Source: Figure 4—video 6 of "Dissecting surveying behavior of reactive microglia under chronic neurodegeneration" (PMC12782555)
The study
The authors film acute slices of cerebral cortex from mice infected with prions, and from non-infected controls, to learn how microglia in a chronically diseased brain move and how they survey neurons.

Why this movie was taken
It is one of a series following individual cells in infected slices. The slice is from a Cx3cr1/EGFP mouse infected with the SSLOW prion strain, at the early clinical stage; no drug is mentioned. Green is EGFP, expressed in myeloid cells, including microglia. Blue is Hoechst, a nuclear stain; the caption calls the blue nuclei neuronal. Single panel. Green numbers 1–4 label EGFP-positive cells chosen by the authors; dashed white ovals, two of them near number 2, indicate neuronal cell bodies. The ovals are at the same screen positions in the first and last frames. One image every 5 min for 3 h, 10x objective, z-stacks of 10 planes about 2 µm apart. Scale bar 20 µm. The player bar and its clock are not experimental time.

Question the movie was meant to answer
How do the numbered green cells behave relative to the indicated neuronal cell bodies over 3 h, and how long does any contact last?

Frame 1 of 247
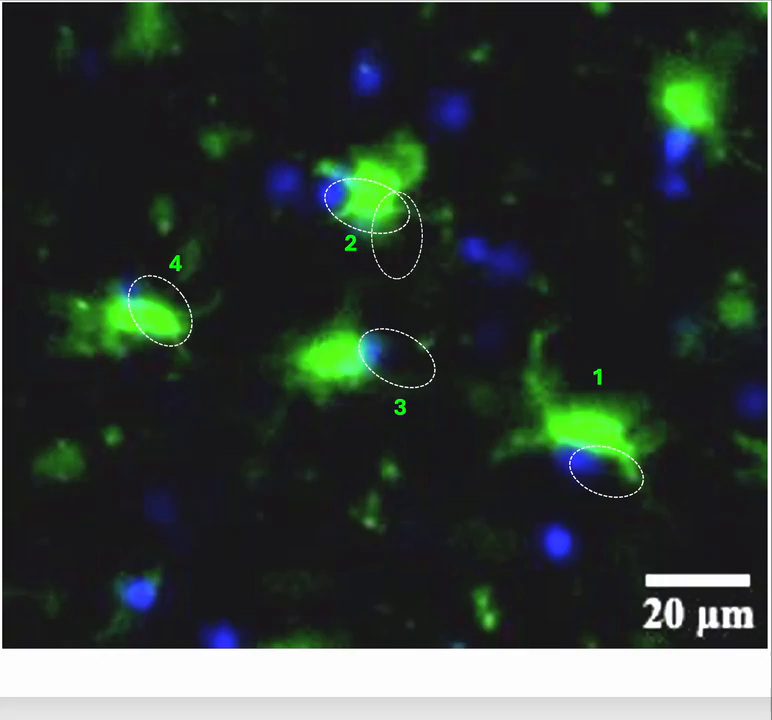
Microglia are the resident immune cells of the cortex. In healthy tissue their small cell bodies largely stay put while fine, branched processes extend and retract, sampling synapses and touching neuronal cell bodies, partly guided by purinergic signals. Chronic prion disease pushes them into a reactive state, and this experiment asks whether such cells still survey from a fixed position or move their whole bodies onto and off neurons, and for how long.

The EGFP-positive cells, probably mostly microglia although the Cx3cr1 reporter also marks other myeloid cells, already look reactive: their bodies are bulky, about 15 µm long in cell 1, with a few short, thick processes instead of a fine arbor. All four numbered cells start against a Hoechst-stained nucleus at the end or rim of an oval. Cell 1 lies along one side of its nucleus and sends a stout process down that side and a longer one out into the tissue; cell 2 borders the nucleus of one oval, while its second oval shows no clear nucleus yet; cells 3 and 4 each cover roughly half of their nucleus. Neuronal cytoplasm is unlabelled and Hoechst also enters microglial nuclei, so overlap through a roughly 20 µm-deep stack suggests contact without proving membrane apposition or engulfment. Duration cannot yet be judged.

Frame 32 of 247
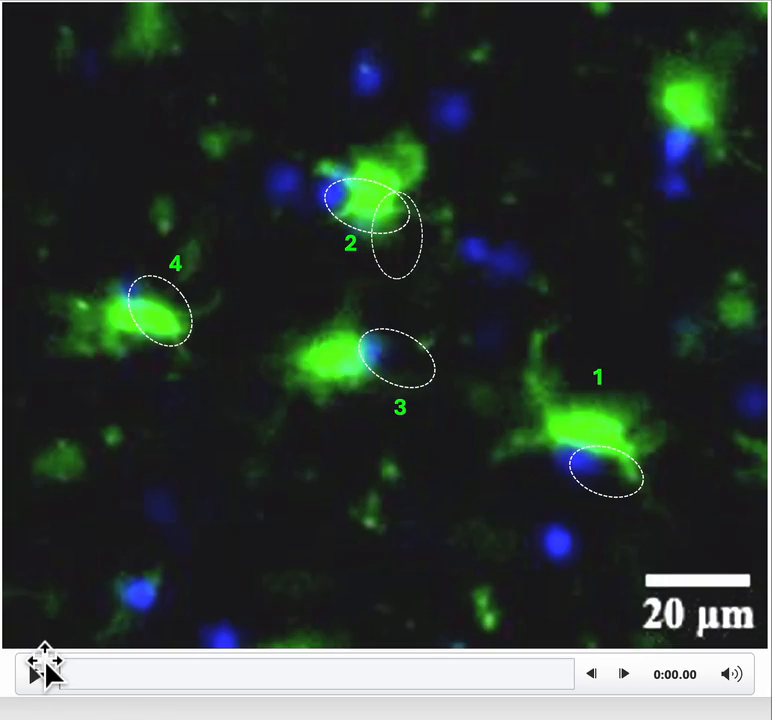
The microglia and their neurons show no change: every EGFP-positive body, process tip and Hoechst-stained nucleus keeps the same outline, down to cell 1's stout process along its neuron and the rim of EGFP around the nuclei beside cells 3 and 4. This is most likely still the first time point, because the recording's player has not yet started. The stillness therefore cannot count as evidence that the cells are immobile or that their contacts last. In acute hippocampal slices, the process tips of both resting and activated microglia move at about 2.4 µm per minute (PMC4634193), so even cells whose bodies stay in place would be expected to change their fine outline between images taken 5 min apart. All four close associations remain starting conditions, with their durations unmeasured.

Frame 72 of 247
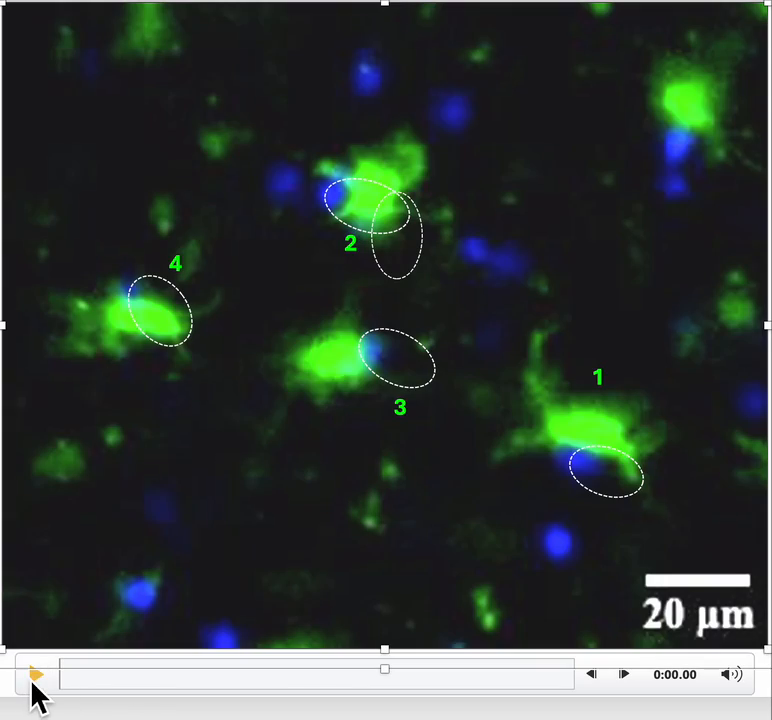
The microglia and their indicated neurons still show no change. All four EGFP-positive bodies, their processes and the neighbouring Hoechst-stained nuclei keep exactly the same outlines, and the faint, thin processes around unnumbered cells are equally fixed. Those fine extensions would be expected to shift first in living tissue, so their complete stillness, with playback not yet started, indicates that this is still the first time point rather than a quiet period in the cells' surveillance. No biological time has been sampled, so the interval cannot distinguish microglia that settle stably against neuronal cell bodies from ones that will crawl away or move between neurons. The four close associations therefore remain the baseline for later comparison.

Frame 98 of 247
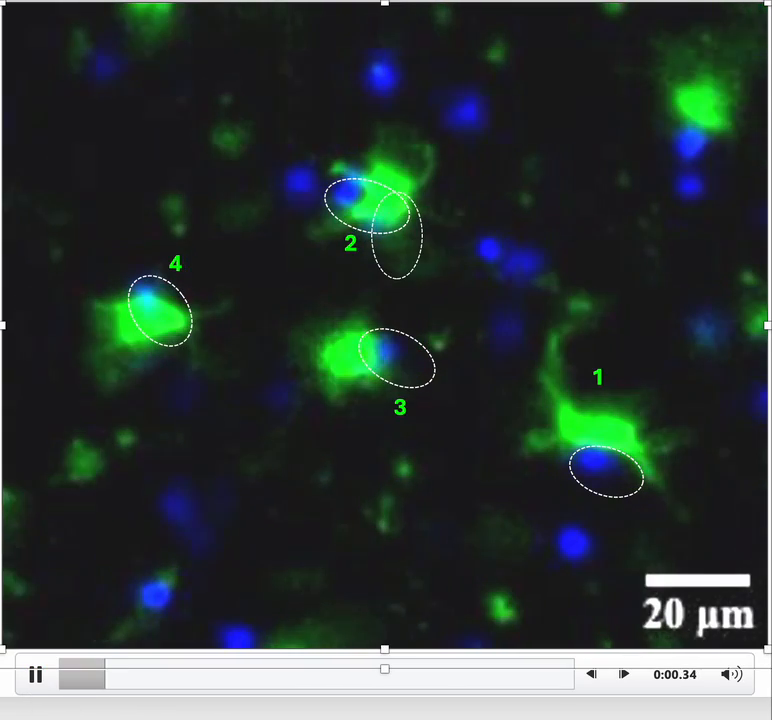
The microglia are now remodelling their outlines while staying beside the same neuronal nuclei, about 15 min into the recording. Nuclei and microglia have shifted together by about 3 µm, so this is slice drift rather than migration; it carries the nuclei farther into the fixed ovals, and movement is best judged against the nuclei themselves.

Relative to those nuclei, cell 1 sends its long process about 7 µm farther out, toward a bulbous tip, while its opposite side arm shortens by about 3 µm. Cell 2's thick lobe thins to a curved rim. Cell 4 replaces the ragged processes on its far side with a broad, soft-edged skirt as its body thickens. This probably reflects actin-driven protrusion and retraction at the free edges. Nuclei all over the field, including ones far from any microglia, also brighten and new ones appear, so Hoechst is probably still entering the tissue or the focal plane is moving; a nucleus becoming clearer beside a microglia is therefore not by itself a sign of new contact. Body contacts appear to persist so far, which fits local probing from a maintained position.

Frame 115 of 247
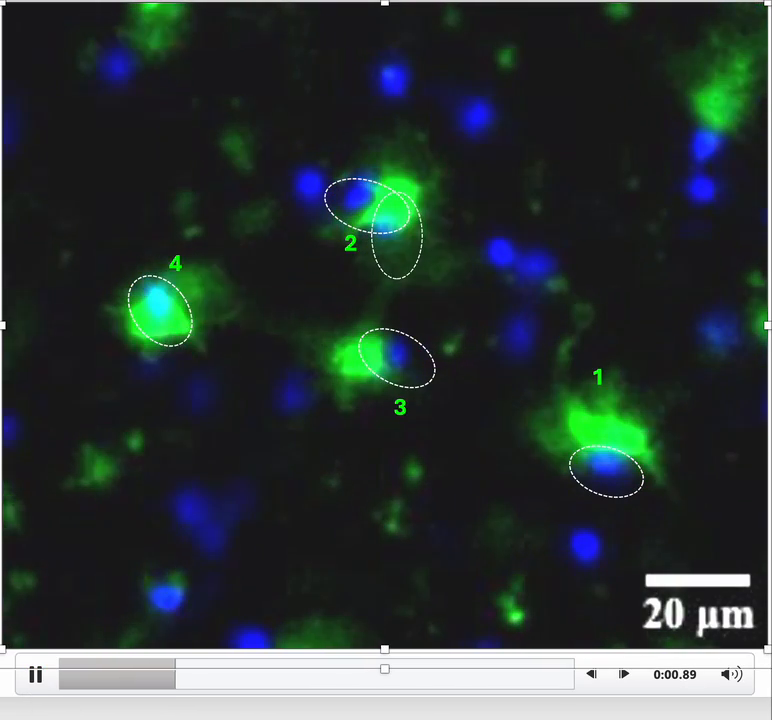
Cell 4 now spreads over its neuron while the other microglia rework their edges beside theirs, over a further 25 min or so. Its EGFP edge advances about 6 µm across the neighbouring nucleus, from covering some two-thirds of it to nearly all, as it draws in its skirt and pushes a broad, thin veil from the opposite side. Hoechst is brightening in nuclei throughout the field, but the moving EGFP edge does not depend on that, so partial covering of the neuron is likely, though changing depth could contribute.

Cell 1's long process reaches its greatest length, then thins to a faint, beaded strand ending in a small loop, as a ragged fringe spreads from the body around its base. Cell 3 draws its edge back, uncovering about half of the nuclear area it overlapped, with its body shifting by less than 1 µm, and sends out faint processes. Cell 2 loses its curved rim, and a second nucleus becomes clear under its body; this may be the second neuron or cell 2's own nucleus taking up dye, as microglial bodies slowly do in this study's non-infected slice. Such sheet-like protrusions probably reflect branched-actin assembly, with retraction driven elsewhere by actomyosin. Because bodies and nuclei drift together by about 2 µm, none of the four has migrated away, and contact has apparently lasted about 40 min.

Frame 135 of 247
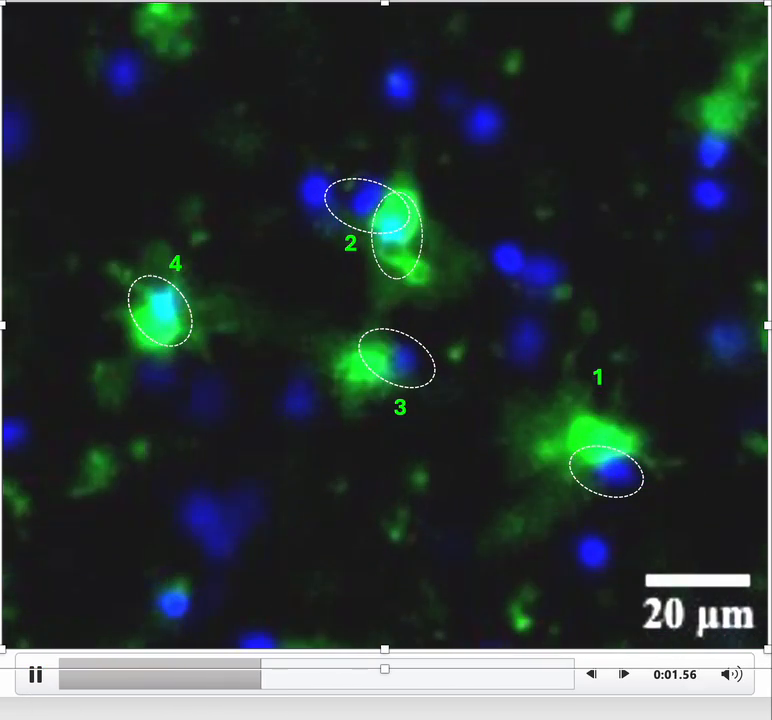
Cell 2 extends a new protrusion past the second neuron position while its body stays where it was, and the other three microglia hold their partners for roughly another 30 min. A faint veil spreads beyond the second nucleus first, brighter bands appear within it, and a thick arm then runs out from the body along that side. Meanwhile the last of cell 2's EGFP draws off the first neuron's nucleus, leaving it bare, although the body still borders it. The core of the body has stayed within about 3–5 µm of the second nucleus since the start, so this is a redistribution of protrusions rather than a move between neurons. The order suggests that exploratory sheets are reinforced as cytoplasm flows into them, probably by actin assembly ahead and actomyosin contraction behind, although some change in depth may contribute.

Cell 1 loses most of its long, beaded process and spreads a broad veil sideways as its body slides about 4 µm along its neuron, trailing edge included. Cell 4 covers its whole nucleus, short processes replacing its earlier veil, and a faint EGFP-positive patch appears nearby, apparently separate from it. Cell 3 stays alongside its own nucleus. These contacts have apparently lasted about 70 min, so reshaping need not mean leaving.

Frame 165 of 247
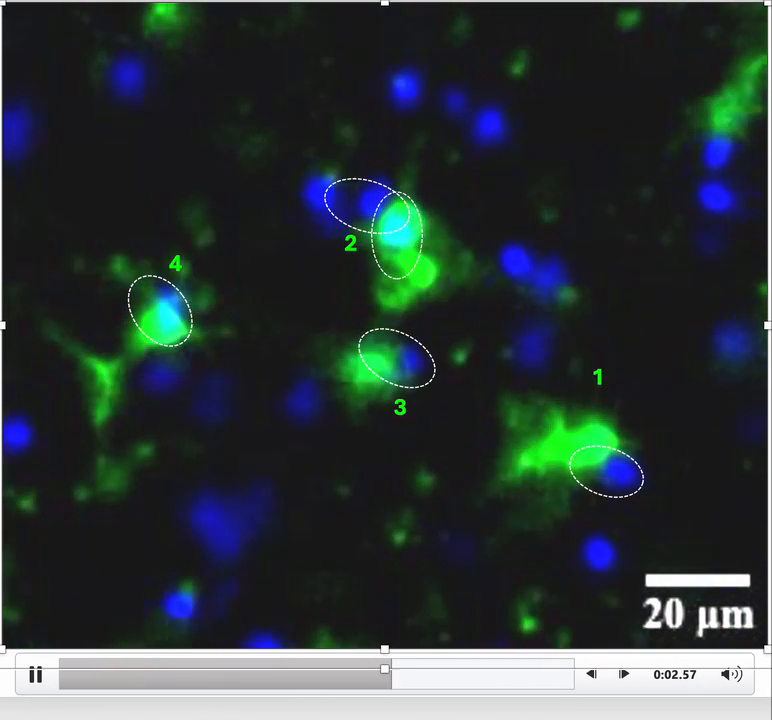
All four microglia still lie against their neurons, so contact has lasted nearly 2 h, but cell 1 is sliding along its neuron and cell 4 is beginning to uncover its own. In cell 1, a small bright spot appears at the far edge of the broad veil, enlarges, and is then joined to the body by a thick bridge. The body follows by about 5 µm, and a faint Hoechst patch inside it, probably cell 1's own nucleus, moves with it; so the cell body itself is travelling around the neuron's edge, not just its protrusions. A thin sheet goes first and cytoplasm fills it, probably by actin-driven spreading followed by contraction behind.

Cell 2's body keeps its place over the second nucleus while ring-shaped lobes push beyond it toward cell 3, then draw back into a compact mass: a probe rather than a move. Cell 4's EGFP uncovers one end of its nucleus, though changing depth could contribute. Beside it the faint patch sharpens into a branched EGFP-positive structure joined to the body by a thin neck, either its own process or a neighbouring cell. Cell 3 stays put.

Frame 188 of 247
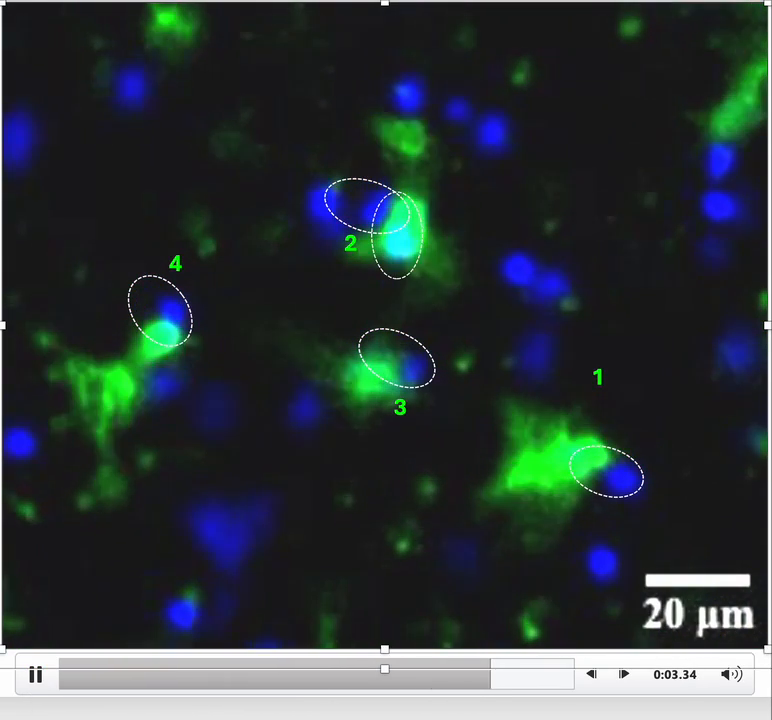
Cell 4 now shrinks off its neuron's nucleus, after about 2.5 h of contact. EGFP coverage of that nucleus falls from most of it to less than a third, mainly in the last 10 min, while the cell's bright core shrinks by about a third and stays at the nucleus's edge. At the same time the branched structure beside it more than doubles in area and its thin neck becomes stout. This is what cytoplasm flowing forward out of cell 4 into an extension, perhaps pushed by rear contraction, would look like, and no separate nucleus is visible in the structure; but a second cell coming into focus remains possible. The nucleus left bare is not cell 4's own, which supports the earlier view that cell 4 had spread over a neighbour.

Cell 2 keeps its position but reverses its probing: its lobe toward cell 3 shrinks and then vanishes within one 5-min interval, just as a thin strand on the opposite side gains a bulb nearly 20 µm from the body's centre, within about 2 µm of another, unmarked nucleus. The nucleus under cell 2's body has never been uncovered, so unlike cell 4's partner it could be the microglia's own. Cell 1 shifts a further 3 µm or so into its sheet and keeps a narrower lobe against its neuron; cell 3 stays.

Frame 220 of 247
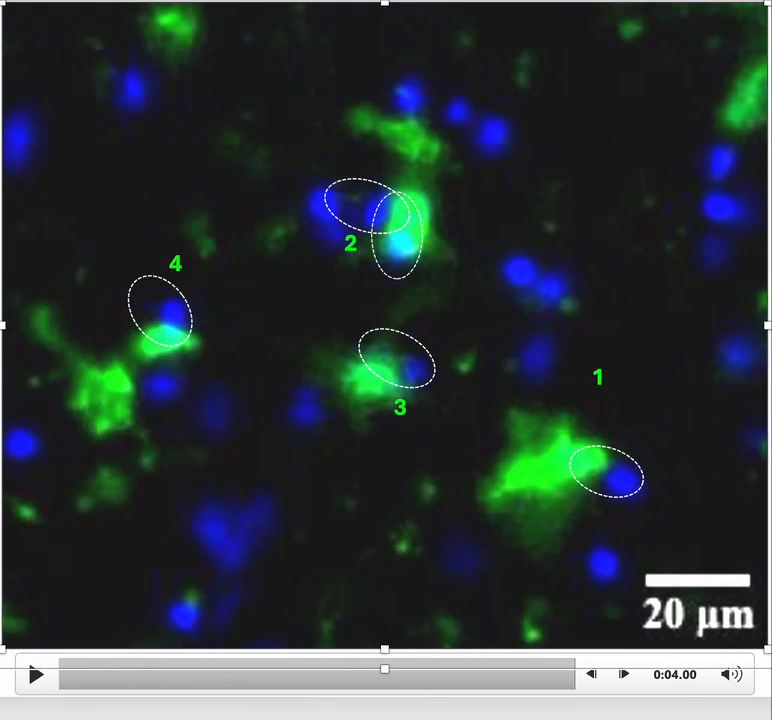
Cell 4 stays at its neuron: its body flattens into a crescent against the nucleus, with a small spur spreading along the neuron's edge. The neck to the neighbouring EGFP-positive mass thins again but does not break, and the mass becomes more compact. The two may be one stretched cell whose flow forward has stalled, or cell 4 and a second microglia that touched it; the lack of a visible nucleus in the mass leans toward one cell without settling it.

Cell 2's body keeps its place while probing two ways. A sheet toward cell 3 spreads and then fades, whereas the bulb on the opposite side persists at the edge of an unmarked nucleus and extends about 6 µm sideways as an arm. This fits one cell sampling a new target while holding its old position. Cell 1 keeps a lobe at its neuron as one side of its veil spreads and the other draws in, and cell 3 stays beside its own nucleus.

Playback has now ended, so cells 1, 3 and 4 kept contact for about 3 h, and cell 2 stayed beside its first neuron and over the second nucleus. These are minimum durations, since every cell is still at a neuron.

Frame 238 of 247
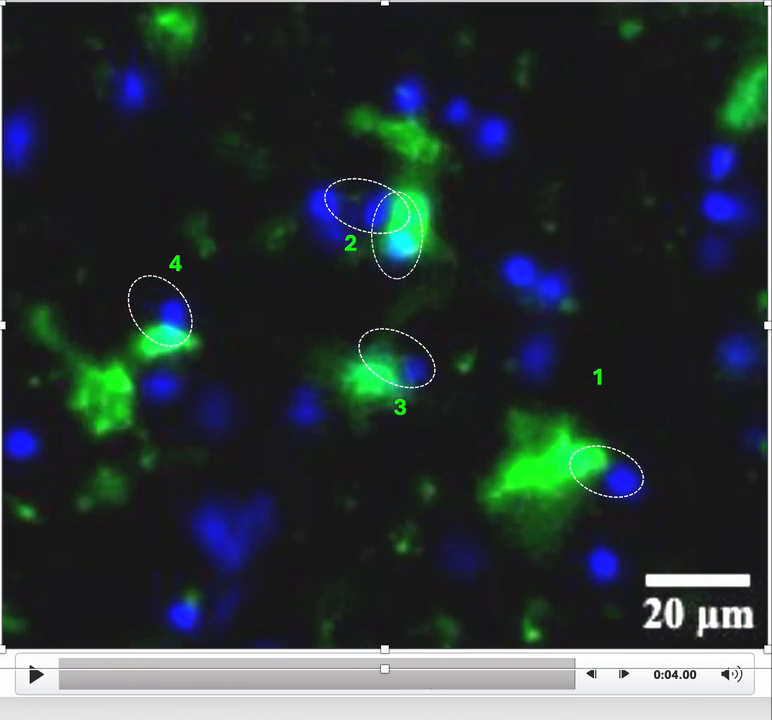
The microglia and their neurons show no further change: even the faint bridge between cell 4 and the neighbouring EGFP-positive mass, and the thin veils around cells 1 and 3, keep exactly the same outlines. Because playback has ended, this is the last time point held on screen, so the stillness adds nothing to the contact times and does not mean surveillance has stopped. It also leaves open whether cell 4 and its neighbour are one stretched microglia or two.

Taken together, the movie shows reactive microglia that stay beside neurons for up to about 3 h or longer in different ways: cell 3 barely moves, cell 2 holds its position while sending protrusions out on opposite sides, cell 4 spreads over a nucleus and then uncovers it, and cell 1's body slides around its neuron without losing it. Adhesion at the neuronal surface may hold the cells while actin remodels the free edges. In fixed brains from prion-infected mice, most such neurons are only partly enveloped; they lack apoptotic markers but show signs of functional decline (PMC11601909). Whether these contacts protect, damage or partly engulf the neurons cannot be judged here, since neuronal membranes are unlabelled.

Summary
Reactive EGFP-positive microglia in this prion-infected cortex keep a body or lobe against a neuron while rebuilding their free edges, probably through actin-driven protrusion and contraction. Tissue drift of about 9 µm carries the nuclei past the fixed ovals, so I judge movement relative to nuclei. The recording holds 36 images, 175 min at 5 min each.

By about 40 min, cell 1's long process extends and then thins, and cell 4 spreads over nearly all of a neighbouring nucleus. By about 70 min, cell 2 has sent an arm past the second nucleus; its body does not change neurons, because it has lain over or beside that nucleus from the start and still borders the first at the end. Cell 1's centre travels about 16 µm over the movie, some 9 µm of it between 70 and 150 min, around its neuron and into a former veil, while a lobe keeps touching. Cell 4 uncovers its nucleus, mainly between 140 and 155 min, yet retains a crescent beside it. From about 145 min cell 2 drops its lobe toward cell 3 and builds a bulb next to a new, unmarked nucleus. Cell 3 stays.

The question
The movie answers partly. All four numbered cells remain beside at least one indicated neuron for the filmed period, so apparent contact lasts about 3 h or longer. Frame 1 shows the starting associations, frame 115 cell 4 over its nucleus, frame 135 cell 2's arm, frame 188 the displacement of cell 1 and the uncovering by cell 4, and frame 238 the contacts remaining at the end. Frames 1–72 and 238 are held images and add no time. Contact starts and ends are not captured, and short detachments between 5-min images would be missed. True membrane contact is unproven, because neuronal membranes are unlabelled and overlap is read through a stack about 20 µm deep. Hoechst also stains microglia: in the study's non-infected slice, microglial bodies become Hoechst-positive over hours. The nucleus under cell 2 is never uncovered and may be its own, so its contact with a second neuron is the least certain.

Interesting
1. Cell 1 spreads a thin veil, fills it with cytoplasm and follows with its body while still touching its neuron (frames 135–188). This could mean that adhesion at the neuron is stronger than the pull of the advancing edge. A faint Hoechst patch, probably its own nucleus, moves about 13 µm with the body, so this looks like crawling around the neuron. In the non-infected slice, most traceable bodies stayed within about 4 µm of the shared drift after 3 h. I am fairly sure of the sequence, not the mechanism. Image F-actin and neuronal membrane together, and inhibit Arp2/3 or myosin II.

2. As cell 4 shrinks off its nucleus, the branched mass joined to it grows, then the neck thins (frames 165, 188, 238). Cytoplasm may be flowing forward in one stretched cell, which the lack of a visible nucleus in the mass favours, or a second cell may have come into focus. Confidence is low. Sparse multicolour labelling and a microglial nuclear reporter would decide, and would also settle whose nucleus lies under cell 2.

3. The unnumbered cell near two nuclei at the field's edge elongates and its bright mass moves away from them (frames 1, 135, 238), so release may occur. Confidence is moderate, limited by focus and cropping. Wider, longer three-dimensional imaging, compared with control slices, would give departure rates.

